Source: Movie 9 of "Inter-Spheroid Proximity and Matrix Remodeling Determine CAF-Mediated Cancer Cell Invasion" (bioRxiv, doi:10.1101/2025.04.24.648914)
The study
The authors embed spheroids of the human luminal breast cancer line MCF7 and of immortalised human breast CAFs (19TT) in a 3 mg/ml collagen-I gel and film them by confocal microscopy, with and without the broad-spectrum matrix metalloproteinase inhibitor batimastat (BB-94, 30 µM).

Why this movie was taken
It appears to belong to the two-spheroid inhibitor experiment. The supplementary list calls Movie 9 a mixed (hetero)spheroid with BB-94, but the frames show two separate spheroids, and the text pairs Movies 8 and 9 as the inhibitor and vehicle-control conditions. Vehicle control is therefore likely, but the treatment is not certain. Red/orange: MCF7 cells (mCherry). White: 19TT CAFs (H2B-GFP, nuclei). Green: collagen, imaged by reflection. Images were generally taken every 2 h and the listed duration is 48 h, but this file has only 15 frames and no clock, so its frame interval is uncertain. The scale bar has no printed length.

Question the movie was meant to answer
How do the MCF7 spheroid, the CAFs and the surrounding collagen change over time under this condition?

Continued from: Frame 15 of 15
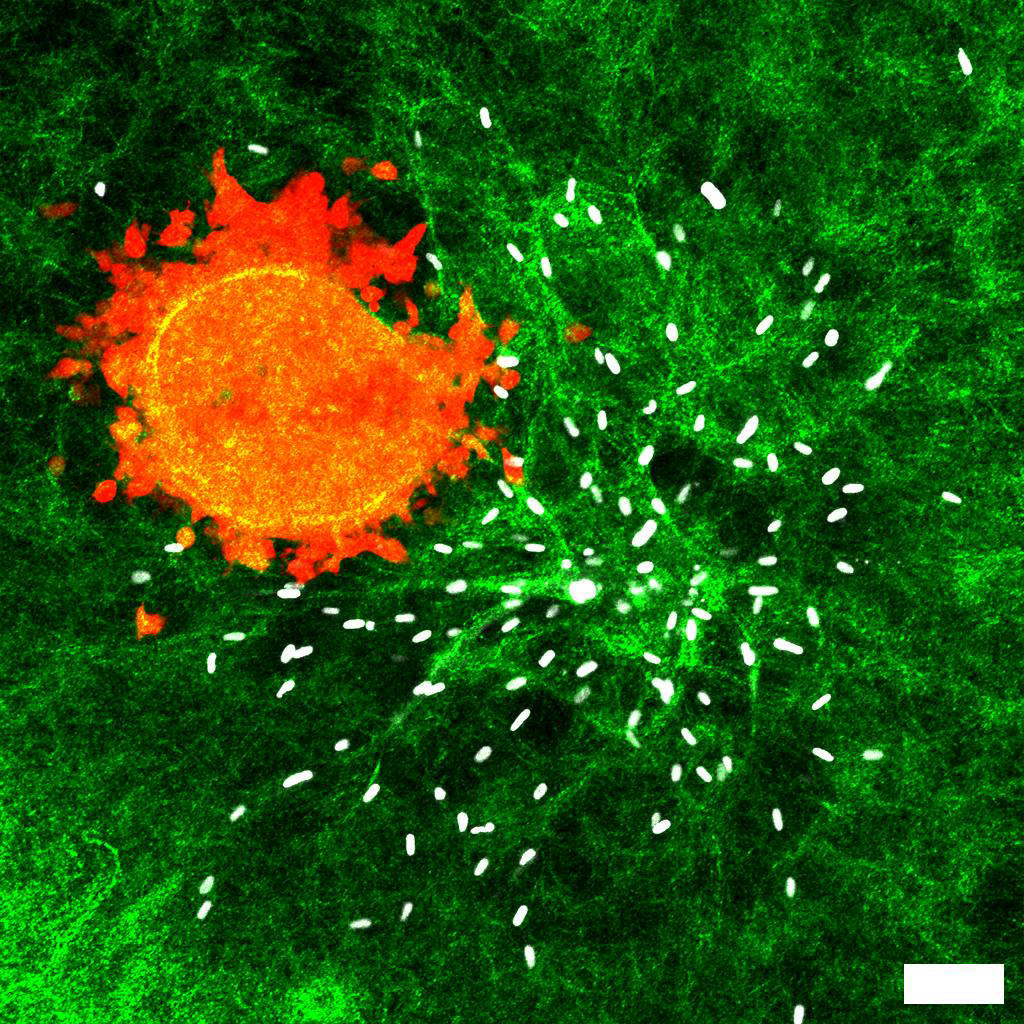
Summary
CAFs turn a compact spheroid into a dispersed, collagen-pulling network, while MCF7 cells expand collectively nearby. Nuclei first leave by frames 2–3 as new radial collagen bundles converge on the CAF core, best explained by actomyosin traction. Emigration becomes general by frame 5 while the core stays dense; the core then halves by frame 7, is sparse by frame 9, and by frame 15 is one compact clump with a few loose nuclei. Radial alignment near the core peaks around frames 3–6 and then falls as bundles form, fade and reappear elsewhere, so tension probably shifts with the moving cells. Reflection also more than doubles in a far corner with few or no CAFs, so brightness is weaker evidence than alignment.

MCF7 cells sprout by frames 2–3, before the first likely CAF contact at frame 7. They loosen around much of the rim by frames 7–9, then join into broad, attached lobes by frames 13–15, suggesting retained adhesion. CAFs mostly pass around them, without visible sustained entry or towing; unlabelled CAF bodies limit this reading. If the 15 frames span 48 h, each step is about 3.4 h, but the interval is unconfirmed.

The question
This movie answers the question partly. It clearly shows CAF dispersal (frames 1, 5, 9, 15), early collagen alignment and later reorganisation (frames 3, 5, 11, 15), and short, mostly attached MCF7 outgrowth (frames 9–15). CAF contact cannot start this outgrowth as a whole, because it precedes visible contact and is about as strong on a flank turned obliquely away from the CAFs as on the side facing them. MCF7 area grows about 3.3-fold, close to the threefold rise over 48 h in the study's CAF-free MCF7 film, so intrinsic growth and spreading could supply most of the expansion. Diffusible signals and transmitted tension remain open, as does local CAF guidance of a few pointed lobes.

The role of MMPs is not settled, but vehicle control is not the better reading. CAFs open large collagen-free cavities in both two-spheroid films with no inhibitor listed, and in Movie 8, although that film is listed as batimastat-treated. Here, with many more visible nuclei than in those two uninhibited films, only small pockets open. This resembles the film of CAFs listed as batimastat-treated, which also disperse without a cavity, so MMP inhibition is likelier here and the Movie 8 and 9 conditions may be exchanged. In HT-1080 cells, MMP inhibition left about half of invasion in aligned 1 mg/ml collagen but almost stopped it at 2.5 mg/ml (PMC4589685), so MMP-independent movement depends on the matrix. The treatment record is needed to confirm.

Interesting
1. A reflective arc persists near the original MCF7 boundary while cells spread beyond it (frames 5–15). It could be compacted collagen or deposited matrix that cells cross. The arc is clear; its identity is uncertain. Staining for collagen I, collagen IV and laminin, with 3D imaging, would test this.

2. The main MCF7 body extends more toward the CAFs, while its opposite edge, marked by that arc, stays nearly fixed (frames 1, 9, 15). CAF traction might draw it across; asymmetric growth or a focal change could also explain it, and MCF7 spheroids without CAFs also expand unevenly. Confidence is moderate for the shift, low for the cause. Gel-bead tracking, blebbistatin and CAF-free controls would separate these.

3. CAFs disperse and align fibres without clearing a cavity (frames 5–15), which may separate traction and migration from bulk collagen removal. Gel differences or spheroid spacing could also prevent a cavity. Confidence is moderate for the difference, low for its cause from single films. Staining for cleaved collagen in matched vehicle and batimastat gels would test it.

